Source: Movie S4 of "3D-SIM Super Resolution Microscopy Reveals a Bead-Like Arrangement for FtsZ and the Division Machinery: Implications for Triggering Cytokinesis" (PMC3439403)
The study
The authors use 3D structured illumination microscopy (3D-SIM) to image FtsZ, the tubulin-like protein that forms the Z ring at the division site, in Bacillus subtilis and Staphylococcus aureus.

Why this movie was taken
It is part of the live time-lapse imaging of Z rings in B. subtilis. Strain SU570 carries ftsZ-gfp in place of the normal ftsZ gene, so all FtsZ is GFP-tagged; this strain is grown and imaged at 30°C. Images were taken on an OMX Blaze every 5 s over 1 min (12 frames). Right: one Z ring in greyscale, brighter meaning more FtsZ-GFP. Left: a 3D intensity plot, apparently of the same ring; height and colour bands (steps of 10, axis 0–80) both show fluorescence intensity, not different markers. The ring is probably seen in the axial view, where resolution is best at its top and bottom (about 118 nm, against 280 nm along the optical axis). No clock or scale bar is printed.

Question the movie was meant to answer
How is FtsZ-GFP distributed around the Z ring, and does this distribution change or stay the same over 1 min?

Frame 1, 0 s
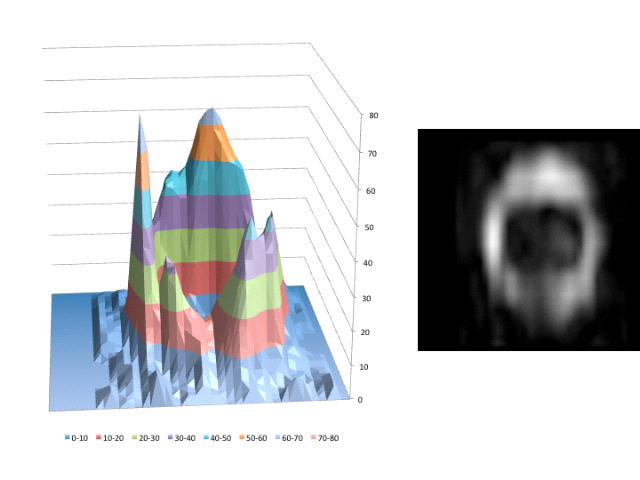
In this dividing *B. subtilis* cell, FtsZ has assembled into a closed or nearly closed Z ring on the inner face of the membrane at the division site. FtsZ is a GTP-binding tubulin relative. From other work, its short protofilaments are tethered to the membrane by FtsA and SepF, recruit the wall-synthesis machinery that builds the septum, and exchange subunits with the cytoplasmic pool within seconds as GTP is hydrolysed. All FtsZ here carries GFP, so intensity reports roughly how much FtsZ sits at each point.

The ring is already far from uniform. FtsZ is densest along one broad arc and at a narrow peak on an adjoining flank, both above 60 units. The opposite flank reaches about 40–50, and the arc facing the dense one breaks into smaller peaks separated by a dip to roughly 10–20. The interior is near background, so little FtsZ lies across the lumen and constriction has not closed it. This suggests clustered filaments rather than one even band, although poorer resolution along the optical axis may broaden some arcs, and depth may dim others.

Sampling every 5 s will test whether these dense regions stay put or are remodelled. A single frame cannot show turnover.

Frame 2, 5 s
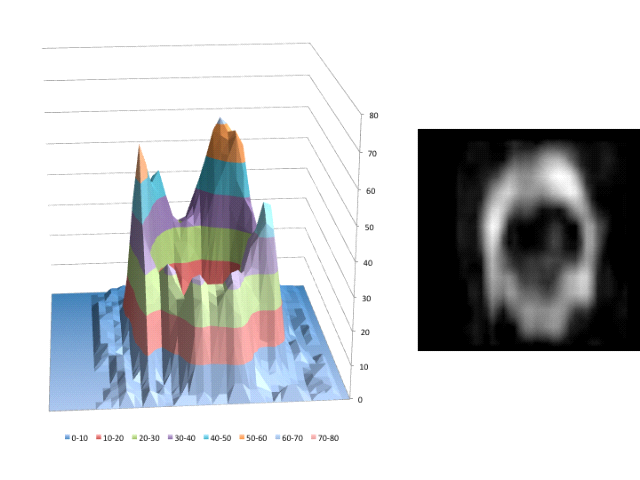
FtsZ is being redistributed around the ring within 5 s, while the ring keeps its width and open lumen. The sparse arc opposite the densest one has gained FtsZ: its dip of about 10–20 is now mostly 20–30, with small crests just above 30, so the earlier gap was not a fixed break. Meanwhile, the broad dense arc has lost FtsZ on one side, leaving a valley near 30 between its narrower main peak and the adjoining flank. That flank's peak has fallen from above 60 to 50–60, and the opposite flank's two crests have become one.

Gain in one arc alongside loss in others, with total ring signal nearly unchanged, argues against simple bleaching. Reconstruction noise or a focus shift could contribute, since the refilled arc also lies farther out along the probable optical axis. Subunit exchange is a likely cause: FRAP in *B. subtilis* gives half-times of roughly 8 s. Treadmilling, measured later at about 27 nm/s in mature *B. subtilis* rings [PMC8079713], could also shift filament clusters by about 0.13 µm in this time. Intensity alone cannot separate the two, or show that FtsZ moved from one arc to another.

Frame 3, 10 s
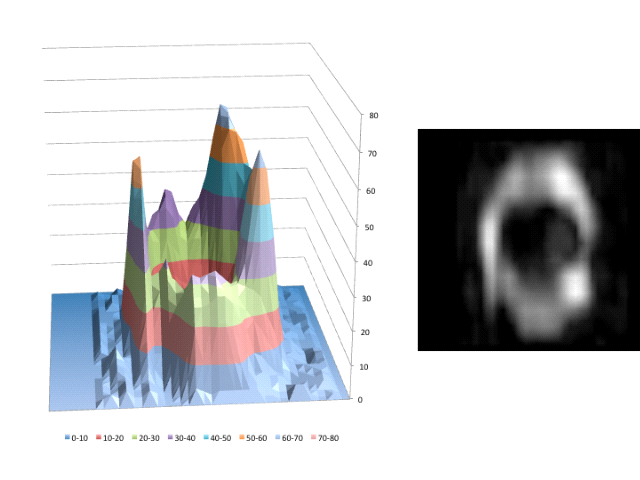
FtsZ has built up sharply on the flank that was previously weaker. Its crest rises from 40–50 to 60–70 units in 5 s, and the greyscale view shows a compact cluster there, with a dimmer stretch between it and the dense arc. Across the lumen, the other flank's main peak stays at 50–60, but its 40–50 shoulder has gone, leaving a separate 30–40 crest with dips near 30 on either side. The densest arc gains only slightly, and the sparse arc stays mostly at 20–30.

A local gain this large cannot be bleaching, and a focus shift alone should not affect one spot so selectively. Probably more subunits or filaments joined this spot than left it, drawn from the cytoplasmic pool, or nearby filaments gathered into a tighter bundle; the dimmer neighbouring stretch would fit the latter. The ring's outline and open lumen persist, so FtsZ is rearranging without measurable constriction.

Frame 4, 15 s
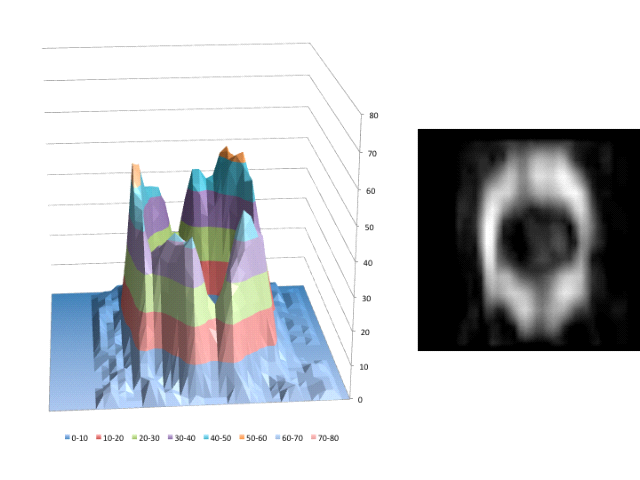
FtsZ disperses from its sharpest clusters and builds up along the formerly sparse arc. The compact flank cluster that formed by 10 s drops from 60-70 to 40-50 units, so it was short-lived. The densest arc falls from 60-70 to just above 50 and spreads into a broader plateau, with a new 40-50 shoulder. Part of the sparse arc climbs from 20-30 to 30-40, with tips just above 40, while a narrow dip to the low 20s opens between it and the shrinking cluster. The other flank's main peak holds at 50-60 and its neighbouring crest grows to 40-50.

Simultaneous gains and losses again fit fast subunit exchange, probably with filaments loosening or moving along the membrane. Reconstruction noise may add to the swings, and 5 s sampling cannot trace FtsZ from one cluster to another. Gaps shift, yet the ring's size and open lumen persist, so the structure outlasts its local arrangement.

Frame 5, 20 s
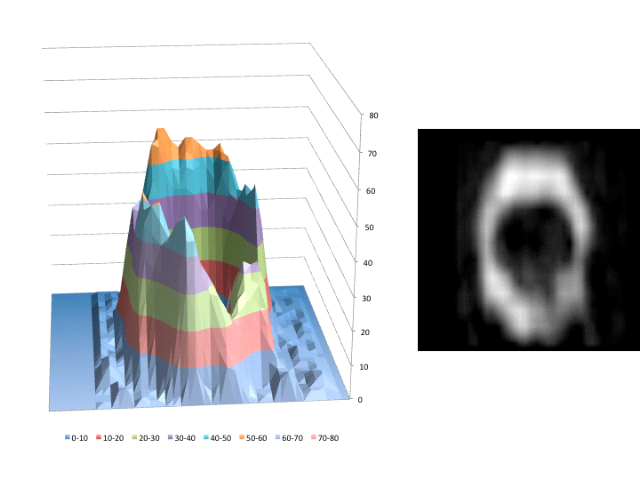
FtsZ fills one gap in the ring while draining further from other parts. The valley between the densest arc and its adjoining flank, in the 20-30 band at 15 s, now exceeds 50, so the dense arc extends toward that flank as one broad plateau with three crests at 50-60. The flank itself loses FtsZ: its middle falls from 50-60 to about 40. Lower crests just above 50 now lie farther along, toward the once-sparse arc, which also gains and reaches 40-50 on that side.

The short-lived cluster on the opposite flank keeps shrinking, from 40-50 to just above 30, and the dip beside it stays near 20. Its decline over two intervals suggests sustained net FtsZ loss there rather than a single-frame fluctuation.

Subunits released at one site probably rejoin filaments elsewhere through the cytoplasmic pool, while short filament movements could help bridge neighbouring clusters. A slight tilt or focus change might exaggerate the contrast between sides. The lumen stays open and the ring's width is unchanged, so this remodelling brings no visible constriction.

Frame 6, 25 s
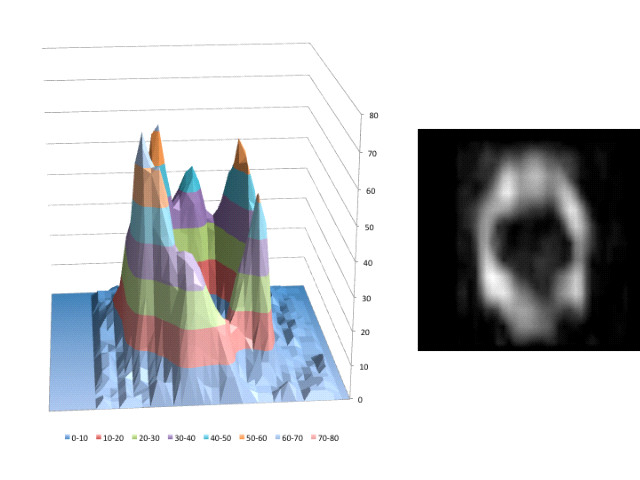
FtsZ breaks out of its broad plateau into discrete clusters. The densest arc, continuous above about 50 units at 20 s, now splits into two peaks near 60, the one toward the adjoining flank just above it, with a weaker 40-50 crest between them, and valleys fall to about 30-40. FtsZ also concentrates on the adjoining flank, from just above 50 to 60-70, while the nearby crest on the once-sparse arc drops from 40-50 to 30-40.

The opposite flank's fading cluster rebounds from just above 30 to just above 50, so the loss I called sustained at 20 s was reversible. Yet the gap beside it deepens to just below 20: neighbouring stretches behave differently, which a uniform focus change or bleaching would not explain, although reconstruction noise may sharpen the peaks.

Probably filaments exchange subunits with the cytoplasmic pool while bundling and loosening locally; treadmilling could contribute. The lumen stays open without clear narrowing, so the clusters are transient states within a persisting ring.

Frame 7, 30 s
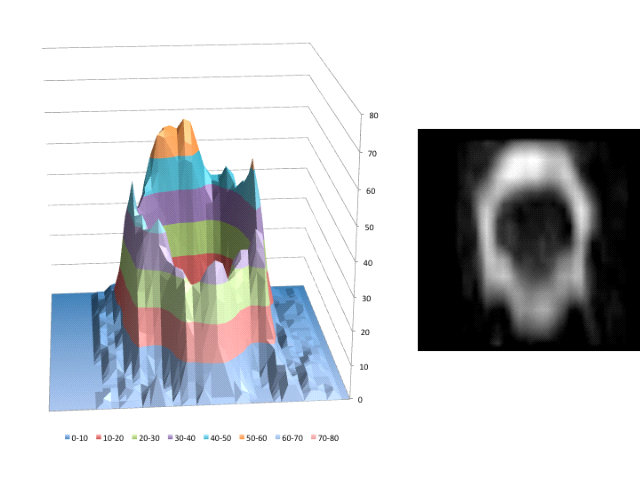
FtsZ spreads back into a more continuous ring, evening out much of the clustering seen at 25 s. In the densest arc, FtsZ fills the valley between the separate peaks, making one broad crest at 50-60 units. The strong cluster on the adjoining flank falls from 60-70 to low crests of 40-50. On the opposite flank, the rebounded cluster drops from just above 50 to about 30-40, while the gap beside it fills from just below 20 to nearly 30. FtsZ stays high farther along that flank, with a narrow tip just above 50.

Clusters shrinking while gaps fill again, with total signal nearly unchanged, points to redistribution rather than bleaching. Probably bundled filaments loosen or slide along the membrane while subunits exchange through the cytoplasmic pool. However, the ring sits displaced by about a tenth of its height along the probable optical axis, toward the dense arc, so a focus shift may account for some of the smoothing. The rebound reported at 25 s was itself brief. Even so, the dense arc still holds more FtsZ than the sparse one, and the lumen shows no clear narrowing.

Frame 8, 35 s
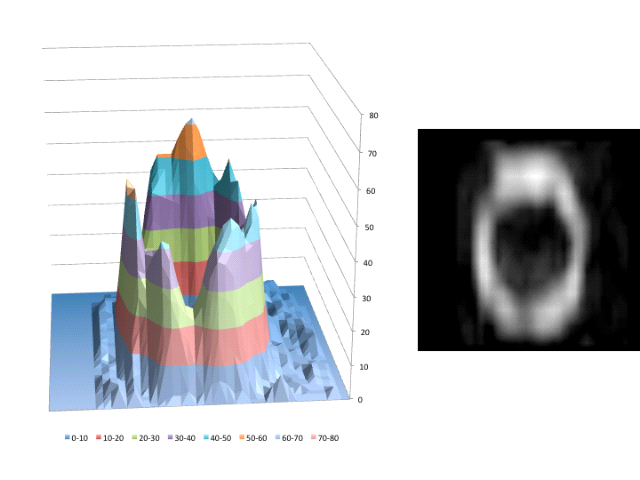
FtsZ gathers back into separate clusters, so the smoother ring at 30 s was as brief as the clustered states before it. The largest gain is where the sparse arc meets the opposite flank: FtsZ there rises from about 30-40 to a broad 40-50 crest. Right beside it, the middle of the sparse arc falls to the low-to-mid 20s, leaving a sharp notch. The densest arc narrows from a wide crest to one peak just above 60 with a lower shoulder, and the adjoining flank's peak climbs from 40-50 to just above 50, while the link between these two dims.

Clusters growing next to deepening gaps suggest that filaments bundle or slide together locally, with subunits also recruited from the cytoplasmic pool. Sharper focus or reconstruction could exaggerate the contrast, but would not readily explain such a broad gain on one side. The lumen stays open without clear narrowing.

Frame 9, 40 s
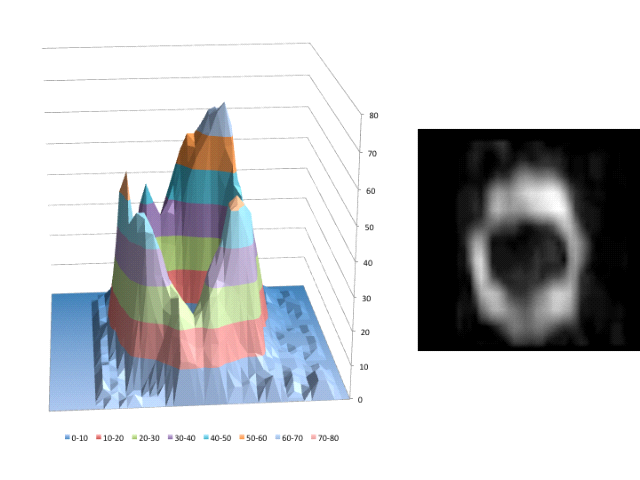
FtsZ becomes more lopsided within the densest arc, gathering toward the opposite flank. The crest, a single peak just above 60 units at 35 s, becomes a broader 60-70 mass displaced that way, while the end near the adjoining flank falls from about 50 to a 40-50 tip with a 30-40 valley beside it. The cluster where the opposite flank meets the sparse arc also tightens, its top now just above 50, and its counterpart across the notch grows from about 40 to 40-50. The notch itself stays mostly in the 20s, so this gap has lasted two frames.

The crest shifts by about a quarter of the ring's width, roughly 0.2 µm if the ring is about 0.7 µm across. That needs about 40 nm/s, faster than the 27 nm/s median for treadmilling in mature *B. subtilis* rings [PMC8079713], so loss at one end with recruitment at the other is at least as likely. The dense arc's crest also sits inward by about a fifth of the ring's height, shortening the lumen along the probable optical axis but not across its width. Division takes many minutes, so local rearrangement or axial reconstruction error is likelier than constriction.

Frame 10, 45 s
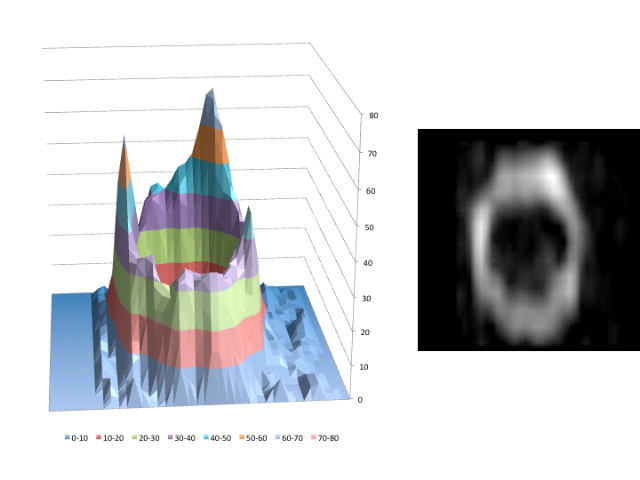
FtsZ loses both clusters beside the notch in the sparse arc while the notch fills, so that arc becomes nearly even. The cluster next to the opposite flank falls from just above 50 units to the low 30s, leaving a narrow 40-50 tip farther along that flank; its counterpart falls from 40-50 to about 30-40, and the notch rises from the 20s to about 30. The gap I noted as lasting two frames was therefore transient. Elsewhere FtsZ concentrates: the adjoining flank's peak climbs from just above 50 to just above 60, and the dense arc narrows to one peak just above 70 toward the opposite flank, its remainder dropping to 40-50.

Smoothing in one arc alongside sharpening in others is hard to explain by uniform defocus. Probably bundles loosen in some places and tighten in others as subunits exchange. The dense arc's inward position has reversed and the lumen has regained its height, supporting local rearrangement or reconstruction error rather than constriction.

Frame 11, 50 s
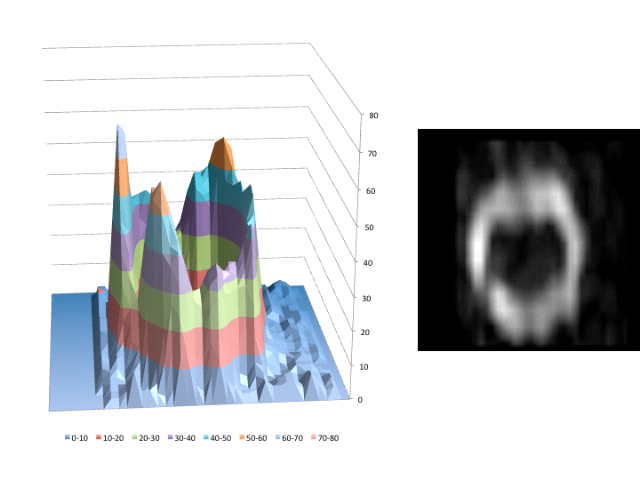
FtsZ condenses into a new cluster at the end of the sparse arc nearest the adjoining flank, rising from about 30-40 to 50-60 units in 5 s. The arc's evenness at 45 s was therefore momentary. FtsZ dips to the 20s between the cluster and the adjoining flank's peak, which itself grows well into the 60-70 band, but stays near 30 on the cluster's other side. The densest arc loses its peak above 70, reaching only 50-60, and splits at a valley near 30, while 40-50 shoulders extend toward the opposite flank.

Strong gain beside a depleted stretch fits nearby filaments gathering into a bundle, with subunits probably also recruited from the cytoplasmic pool, though reconstruction noise may deepen the gap. The once-sparse arc can now match the dense one locally, so the original asymmetry is only a tendency. The dense arc again sits inward and the lumen is shorter along the probable optical axis, but the ring's width is unchanged and the earlier inward position reversed within 5 s, so this is not evidence of constriction.

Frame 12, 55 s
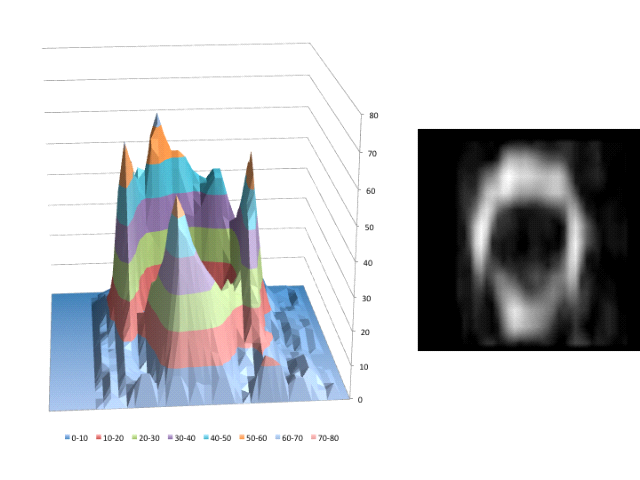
FtsZ fills the split in the densest arc, replacing the valley near 30 with a broad 40-50 crest whose peak, just above 60 units, now lies toward the adjoining flank. FtsZ also concentrates on the opposite flank, from 40-50 to a narrow 50-60 peak, while the adjoining flank drops from 60-70 to about 60. The sparse arc's new cluster persists just above 50 but lies nearer the arc's middle, by roughly a tenth of the ring's width. Treadmilling could cover that short distance, as could loss on one side with recruitment on the other. FtsZ thins to about 10-20 between this cluster and the adjoining flank, nearly separating them, but a 20-30 band still joins the arc to the opposite flank. Reconstruction may exaggerate the deeper gap.

The dense arc's inward position has reversed again, and the distance between flanks is unchanged, so no constriction is evident. Over the minute, FtsZ stayed unevenly distributed but its clusters and gaps kept changing, while total ring signal varied by only a few percent, so bleaching cannot explain the pattern. Probably subunit exchange and filament movement continually rebuild a ring that persists as a whole.

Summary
FtsZ forms a membrane-associated ring whose overall form outlasts the arrangement of its parts. From other work, GTP-driven FtsZ filaments, tethered by FtsA and SepF, exchange subunits with the cytoplasm and guide septal wall synthesis. Here FtsZ starts unevenly (0 s), with peaks above 60 units and a sparse arc dipping to 10-20. That arc partly fills by 5 s, and a cluster on the opposite flank rises to 60-70 at 10 s, then fades to just above 30 by 20 s. FtsZ then alternates between clustered and smoother states: separate peaks at 25 s, a more continuous ring at 30 s, and a lopsided dense arc at 40 s. A cluster reaching 50-60 forms in the sparse arc at 50 s and lies nearer the middle of that arc at 55 s. Total ring signal stays within about 5% of its mean. The ring's width is steady after a small early change, so no constriction is evident; the dense arc's inward jumps at 40 and 50 s each reverse within 5 s. Subunit exchange, bundling and treadmilling probably contribute, but intensity alone cannot separate them.

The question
FtsZ is distributed unevenly around this ring, and its distribution changes repeatedly over the minute. The movie answers clearly for the reconstructed intensity, but only partly for the underlying filaments. Comparing 0, 15, 30, 40 and 55 s shows peaks and gaps changing height and place; a typical point changes by 6-9 units per interval. One bias lasts: the dense arc averages about 51 units and the sparse arc about 40, and the dense arc is ahead in all 12 frames. With that lasting pattern removed, neighbouring frames resemble each other only weakly and frames 10 s apart not at all, so clusters cannot be followed reliably at this sampling. Simultaneous gains and losses with a nearly constant total rule out bleaching alone, unless the published intensities were already corrected. The greyscale view is rescaled to its own peak in each frame, so brightness over time rests on the plot. Axial jumps at 30, 40 and 50 s show that focus or reconstruction contributes to some changes, and no fixed-ring control accompanies the movie. One ring cannot show the mechanism, how typical it is, or whether apparent gaps truly lack FtsZ.

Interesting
1. FtsZ returns to favoured regions. The highest peak lies in the dense arc in about eight of 12 frames and on the adjoining flank in the others. Membrane anchors or the division machinery might favour filament attachment there. Confidence is low: the dense and sparse arcs probably face opposite ends of the optical axis, and several sibling rings in the same study's field view look dim at a shared end, so depth could bias the pattern. Test: stand cells upright so the whole ring lies in the imaging plane, and co-image FtsA or SepF.

2. FtsZ peaks shift along the ring at different apparent rates. If the ring is about 0.7 µm across, the sparse arc's cluster moves under 0.1 µm from 50 to 55 s, within reach of treadmilling at about 27 nm/s [PMC8079713], whereas the dense crest shifts about 0.2 µm from 35 to 40 s, which is faster than typical treadmilling. Loss on one side with recruitment on the other could explain either. Confidence in directed motion is low from two frames. Test: image about every second by TIRF, track single molecules, and use FtsZ mutants with slower GTP hydrolysis.

3. The ring keeps its outline even when FtsZ thins to about 10-20 between the sparse arc and the adjoining flank at 55 s. A continuous dense band may not be needed to maintain it over seconds. Confidence is moderate, because faint filaments could bridge the gap. Test: single-molecule localisation or cryo-electron tomography, with fixed-ring controls to measure reconstruction noise.

